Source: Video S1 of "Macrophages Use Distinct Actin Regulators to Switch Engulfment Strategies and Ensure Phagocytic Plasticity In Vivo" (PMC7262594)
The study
The authors film macrophages in live Drosophila embryos and use mutants of actin regulators to study how these cells deal with dead cells and other particles. In the embryo, macrophages spread along the ventral midline, in the space between the overlying epithelium and the developing central nervous system, where cells die as part of normal development.

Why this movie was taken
It is part of the basic description, in embryos without actin-regulator mutations, at stage 12, while macrophages are dispersing. Macrophages express LifeAct-GFP (green, labels F-actin) under singed-GAL4. Fluorescent Annexin V-568 (red, labels apoptotic corpses) was injected into the space the macrophages move through. An arrow marks a labelled corpse. Single panel, spinning disc confocal, maximum projection of a z stack (0.5 µm slices), ventral side. One image every 30 s; the printed clock runs from 00:00 to 15:00 (min:s). Scale bar 10 µm.

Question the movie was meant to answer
How do macrophages and their actin-rich protrusions behave around apoptotic corpses over time, and what happens to the corpses?

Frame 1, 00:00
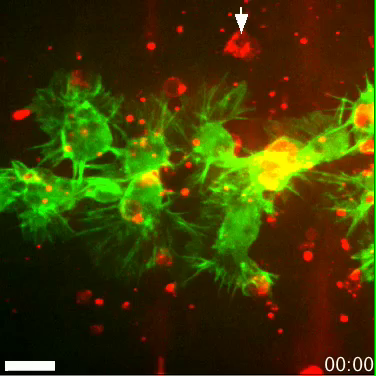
Macrophages here are both migrating and clearing dead cells as they disperse along the ventral midline, between the epithelium and the developing nervous system. A dying cell exposes phosphatidylserine, which Annexin V binds. In other work, receptors such as Draper and Simu let fly macrophages recognise corpses, and actin then drives membrane around the target to form a phagosome, which is later acidified and degraded. LifeAct-GFP reports where F-actin builds protrusions, so the movie can test how these meet a corpse and whether engulfment follows.

At the start, the macrophages are already spread and active: they extend broad, thin lamellae stiffened by radiating actin bundles, and F-actin-rich processes link neighbours. Many have probably eaten already, since their bodies contain Annexin-positive spots and one holds a large, rounded labelled compartment edged by F-actin, although a projection cannot exclude material lying above or below. Elsewhere, a macrophage's actin-rich tip surrounds a corpse at its margin, consistent with capture or early engulfment. The arrowed corpse, roughly 6–7 µm across, is still free: it lies several micrometres beyond the nearest macrophage's protrusions, with no visible F-actin around it. Many smaller labelled particles, probably apoptotic fragments, also remain uncollected.

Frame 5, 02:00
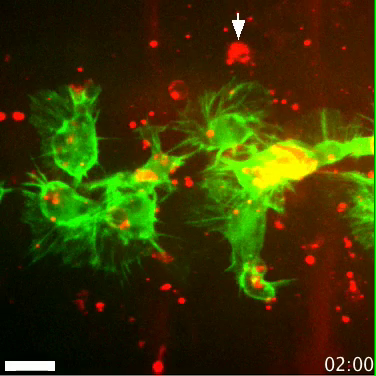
Macrophages are remodelling the same actin network for movement and for eating. The clearest engulfment is at the lower tip of the elongated central macrophage: its spiky lamella collapses within about a minute, and F-actin gathers into a cup, then a nearly continuous rim around Annexin-positive material. This supports active uptake there, probably by Arp2/3-driven actin assembly, although a projection cannot show whether the phagosome has sealed.

The macrophage nearest the arrowed corpse shifts its body a few micrometres toward it and spreads a broad, bundle-ribbed fan. The fan still stops about 3 µm short, and the corpse has no actin coat, so contact has not begun; directed attraction is possible but unproven.

Another macrophage narrows its front into an actin-rich stalk ending at a corpse, suggesting adhesion while the surrounding lamella retracts. The large labelled compartment in its neighbour persists, so processing outlasts these rapid actin changes.

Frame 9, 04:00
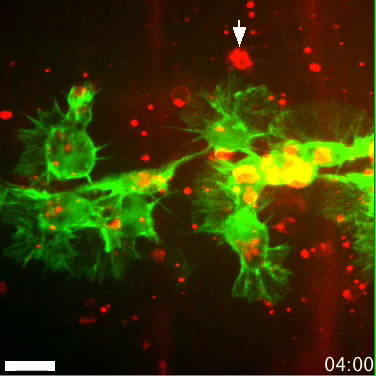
Macrophages switch the same actin machinery from eating back to spreading within about two minutes. In the elongated central macrophage, the F-actin cup opens and disassembles while its Annexin-positive contents shift several micrometres toward the cell body. A fresh, bundle-ribbed lamella then fans out beyond them. This strengthens the case for internalisation; local actin turnover probably frees subunits for the new protrusion.

At the end of its stalk, the other feeding macrophage now surrounds labelled material with an actin-rich cup, with a second actin-edged compartment behind it, so capture has probably progressed from adhesion.

The large compartment previously described as persistent loses its rounded outline after 03:00, amid a brief burst of F-actin at its rim. It may be shrinking or deforming, but it lies where two macrophages meet, so its enclosure is uncertain.

The arrowed corpse remains uncoated, though the gap narrows to about 2 µm. Nearby particles shift similarly, so drift, rather than pulling, probably contributes.

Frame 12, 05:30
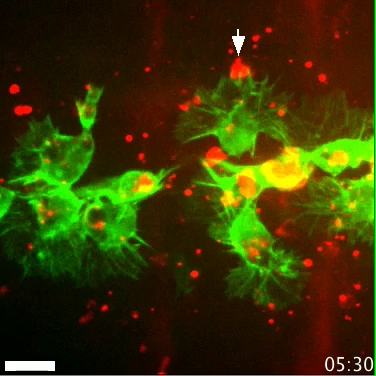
The macrophage nearest the arrowed corpse now meets it. Its broad lamella closes the gap by about 05:00, and by 05:30 actin-rich spikes touch and slightly overlap the corpse's near side. The leading edge barely advances, while the corpse and neighbouring free particles shift about 2–3 µm, so drift probably carries the corpse onto a protrusion already in place. No actin cup follows yet: this is contact, not proven engulfment. The cell also loses a thin link: the strand that joined its rear to a spindle-shaped macrophage of the neighbouring cluster frays from 04:30 and is gone by 05:30.

The stalked macrophage opens its cup at the far end and narrows its neck, while the compartment behind reaches the body, consistent with inward transport. Its body also contacts the macrophage below.

Where those lower macrophages meet, a rounded compartment with Annexin at its rim and a dark centre reappears by 04:30, then gains an F-actin edge. If it is the earlier one, it had probably deformed, not been degraded.

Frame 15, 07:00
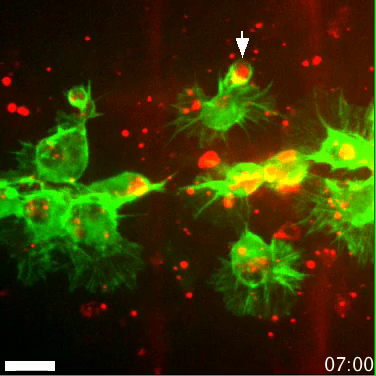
The macrophage touching the arrowed corpse turns contact into engulfment. After a lag of about 30–60 s, F-actin forms a cup at its near side by 06:30, then a nearly continuous rim by 07:00, thickest toward the cell. The corpse moves only about 1 µm while the cell body advances about 5 µm and the adjoining lamella narrows into actin bundles, so the eater comes to its meal. The cell has probably redirected actin assembly from its spreading edge to the corpse, through receptor signalling, but closure remains unproven.

Contact does not guarantee uptake: between this cell and the elongated one, a labelled central macrophage touches a large corpse with two processes, then leaves it behind as they withdraw. The elongated macrophage pulls away from that central neighbour, their bridge thinning to a thread by 06:30, and spreads its own fan.

The stalked macrophage rebuilds an actin ring around the larger material still at its tip, although a small compartment has already passed down the neck. In the cluster below it, the large Annexin-rimmed compartment loses its dark centre by 06:00, leaving only small labelled patches: it has probably shrunk, emptied or collapsed.

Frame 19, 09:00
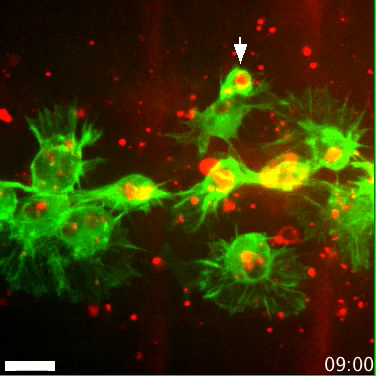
Macrophages carry two feeding events forward at different speeds. The stalked macrophage opens its tip ring by 07:30, and its Annexin-positive material passes down the widening neck into the body by 08:30, while a lamella spreads ahead. This supports retrieval followed by a quick return to exploring, although one labelled particle lies outside or beneath the new lamella, so uptake was perhaps incomplete.

The macrophage holding the arrowed corpse now encloses it in a thick, nearly continuous F-actin rim, yet keeps it at the end of a neck rather than drawing it in. Its lamella shrinks meanwhile, consistent with actin being redirected to the cup. A smaller labelled spot at the neck could be a fragment or an older meal; sealing remains unproven.

The central macrophage's body shifts about 5 µm away from its heavily labelled neighbour, stretching their contact into a bridge, and meets the corpse it earlier left behind. That corpse still lacks an actin coat, so abandonment was not final, but uptake has not visibly begun. The formerly elongated macrophage, now fan-shaped, also touches a hollow, Annexin-rimmed corpse with a thin process, and builds no cup there.

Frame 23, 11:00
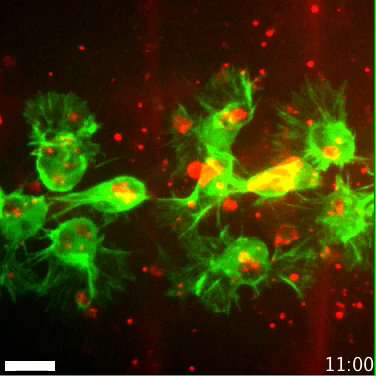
The macrophage holding the arrowed corpse retrieves its meal and returns to exploring. The corpse stays within an F-actin cup until about 10:00 as the neck shortens and widens. By 10:30 the thick rim has partly dismantled and a bundle-ribbed lamella spreads beyond it. By 11:00 the Annexin-positive material, now elongated, lies at the cell body, roughly 4–5 µm closer to its centre than at 09:00. This strongly supports internalisation about 5–6 min after contact, close to the 5–7 min reported for recruitment and uptake in fly embryos (PMC7612538), and freed actin has probably fed the new lamella. The persistent Annexin signal shows that digestion is not complete. The cell's rear meanwhile makes broad, F-actin-rich contact with the central macrophage.

A lower macrophage in the far cluster starts the opposite switch: F-actin gathers along one side of its body and into a stalk, whose tip flanks and partly cups a labelled particle by 11:00.

That cluster also loosens. The rounded upper cell and its lower neighbours lose their broad contacts by 10:30, perhaps through the contact repulsion known in these macrophages (PMC4398973). The large corpse beside the central macrophage still has no actin coat.

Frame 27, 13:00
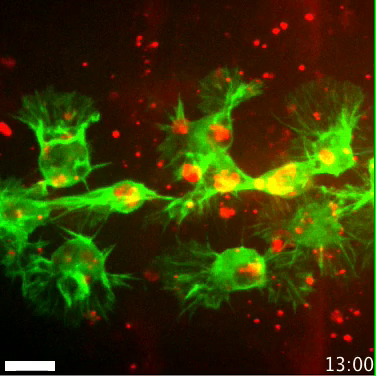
Macrophages in the far cluster complete two rapid captures. The lower one wraps the particle at its stalk tip in an F-actin cup by 11:30; the particle moves about 3–4 µm inward and the body advances to meet it, so by 12:30 they overlap at the body's actin-rich edge. This strongly suggests uptake, although sealing is hidden. A second labelled particle stays uncollected at the lamella's edge. By 13:00 a thick actin ring stands beside the captured particle, its centre mostly Annexin-negative: possibly an unlabelled target, a macropinosome or a folded ruffle.

The rounded upper cell feeds at its rear, away from its lamella. Annexin-positive fragments meet its actin-thickened rear edge by 11:30 and lie within its outline by 13:00, so eating probably need not interrupt spreading at the front.

The large corpse touching the central macrophage draws an actin response: processes overlap it by 12:30 and border much of it by 13:00, without a continuous cup. Some strands descend from the arrowed-corpse macrophage, which now adjoins it, so the cell responding is uncertain. A smaller corpse below stays uncoated.

The heavily labelled macrophage shows a separate, rounded compartment in its neck by 13:00, perhaps through phagosome rearrangement or fission.

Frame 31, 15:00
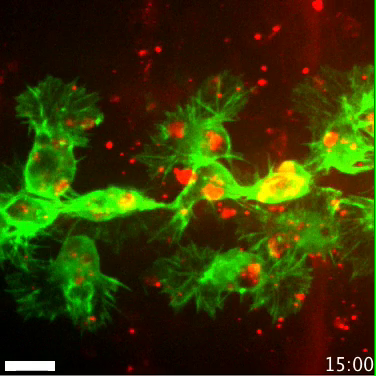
Contact and an actin response do not commit a macrophage to eating. F-actin-rich processes stay against the large corpse until about 14:00, then most disappear. By 15:00 the corpse rests without an actin cup against the central macrophage's flank. Receptor signalling was probably too weak or brief to sustain actin assembly. Another macrophage meanwhile spreads its lamella over the hollow, Annexin-rimmed corpse, and F-actin overlaps one edge of it by 15:00: perhaps early uptake, though the projection could simply superimpose them.

Ingested material keeps moving. In the heavily labelled macrophage, the neck compartment touches the body's labelled mass, parts from it and rejoins it within about a minute, so no lasting fusion is shown, and another compartment bulges from its flank from 14:00. Annexin signal persists inside the cells, including the arrowed corpse's, so processing outlasts uptake, although the dye itself may resist degradation.

In the far cluster, the captured particle stays at the lower cell's body. The thick actin ring beside it disassembles by 14:00 and a thinner, mostly Annexin-negative one appears by 15:00, favouring ruffling or macropinocytosis over corpse uptake. The rounded upper cell regains broad contact with its neighbour, which retracts its lamella as F-actin thickens at its edge. Other macrophages keep broad fans: exploration continues.

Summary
Macrophages dispersing along the midline use one F-actin system to explore and to eat. They spread lamellae ribbed by actin bundles, build cups around Annexin-positive corpses, then dismantle the cups and spread again. Known receptors such as Draper and Simu probably link recognition to actin assembly. From 00:00 to 04:00 one macrophage formed and dissolved a cup as its labelled contents moved toward the body. A stalked macrophage held a corpse at its tip, then retrieved most of the material by 08:30. The arrowed corpse was free until about 05:00, cupped by 06:30, rimmed by 07:00 and held on a neck until about 10:00. By 11:00 it lay at the cell body beneath a fresh lamella, and labelled material remained inside the cell at 15:00. In the far cluster, another macrophage cupped a particle at a stalk tip and brought it to its body between 11:00 and 12:30, while the once-stalked cell took fragments in at its rear. Another large corpse was touched, left, met again and partly bordered by F-actin, but had no cup at 15:00. Macrophages meanwhile repeatedly joined and separated.

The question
The movie answers this partly. Behaviour is clear for the arrowed corpse: an existing lamella meets it, probably helped by drift (04:00–05:30), an F-actin cup surrounds it as the cell body advances about 5 µm (06:30–07:00), the rim thickens (09:00), and retrieval and respreading follow (11:00). Contact to retrieval takes about 5–6 min, close to the 5–7 min reported for recruitment and uptake in fly embryos (PMC7612538). Protrusions of different shape serve: a broad lamella meets the arrowed corpse, but thin stalks and a cell's rear edge also capture material. Other corpses show that contact does not guarantee uptake (07:00, 13:00–15:00). The macrophage very probably internalises the arrowed corpse, since its label travels with the cell body, but the projection cannot prove phagosome sealing. Its digestion is not shown, because Annexin persists at 15:00. The movie cannot establish whether corpses attract protrusions, nor which actin regulators act.

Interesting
1. *Selective uptake.* The large corpse without a cup may display weaker eat-me signals, adhere poorly or lie at another depth. Repeated contact is fairly clear, though two adjoining cells may have supplied the processes; the reason it is not eaten is unknown. Test it with z-resolved imaging, quantified phosphatidylserine exposure, and reporters or mutants of Draper and Simu.

2. *Feeding versus spreading.* Lamellae shrink as cups thicken and return as cups dissolve, suggesting competition for actin or its nucleators. The timing recurs in at least two cells, but causation is uncertain: one cell captured fragments at its rear while keeping a lamella, and other cells ruffle without feeding. Measure F-actin in both structures over time, tag Scar/WAVE and Ena, and photoactivate cup actin to see whether it enters the new lamella.

3. *Heavily loaded macrophages.* The most labelled macrophage stays compact, with few broad lamellae, while lightly loaded cells fan out. Cargo may limit spreading, as lysosomal overload impairs macrophage migration in zebrafish (PMC4819607). Against this, loaded fly embryo macrophages stay motile, although high burden impairs their uptake of wound debris (PMC7612538). This is tentative: few cells, and confinement or neighbour contacts could explain it. Correlate load with protrusion and speed across embryos, then alter apoptosis or phagosome degradation.

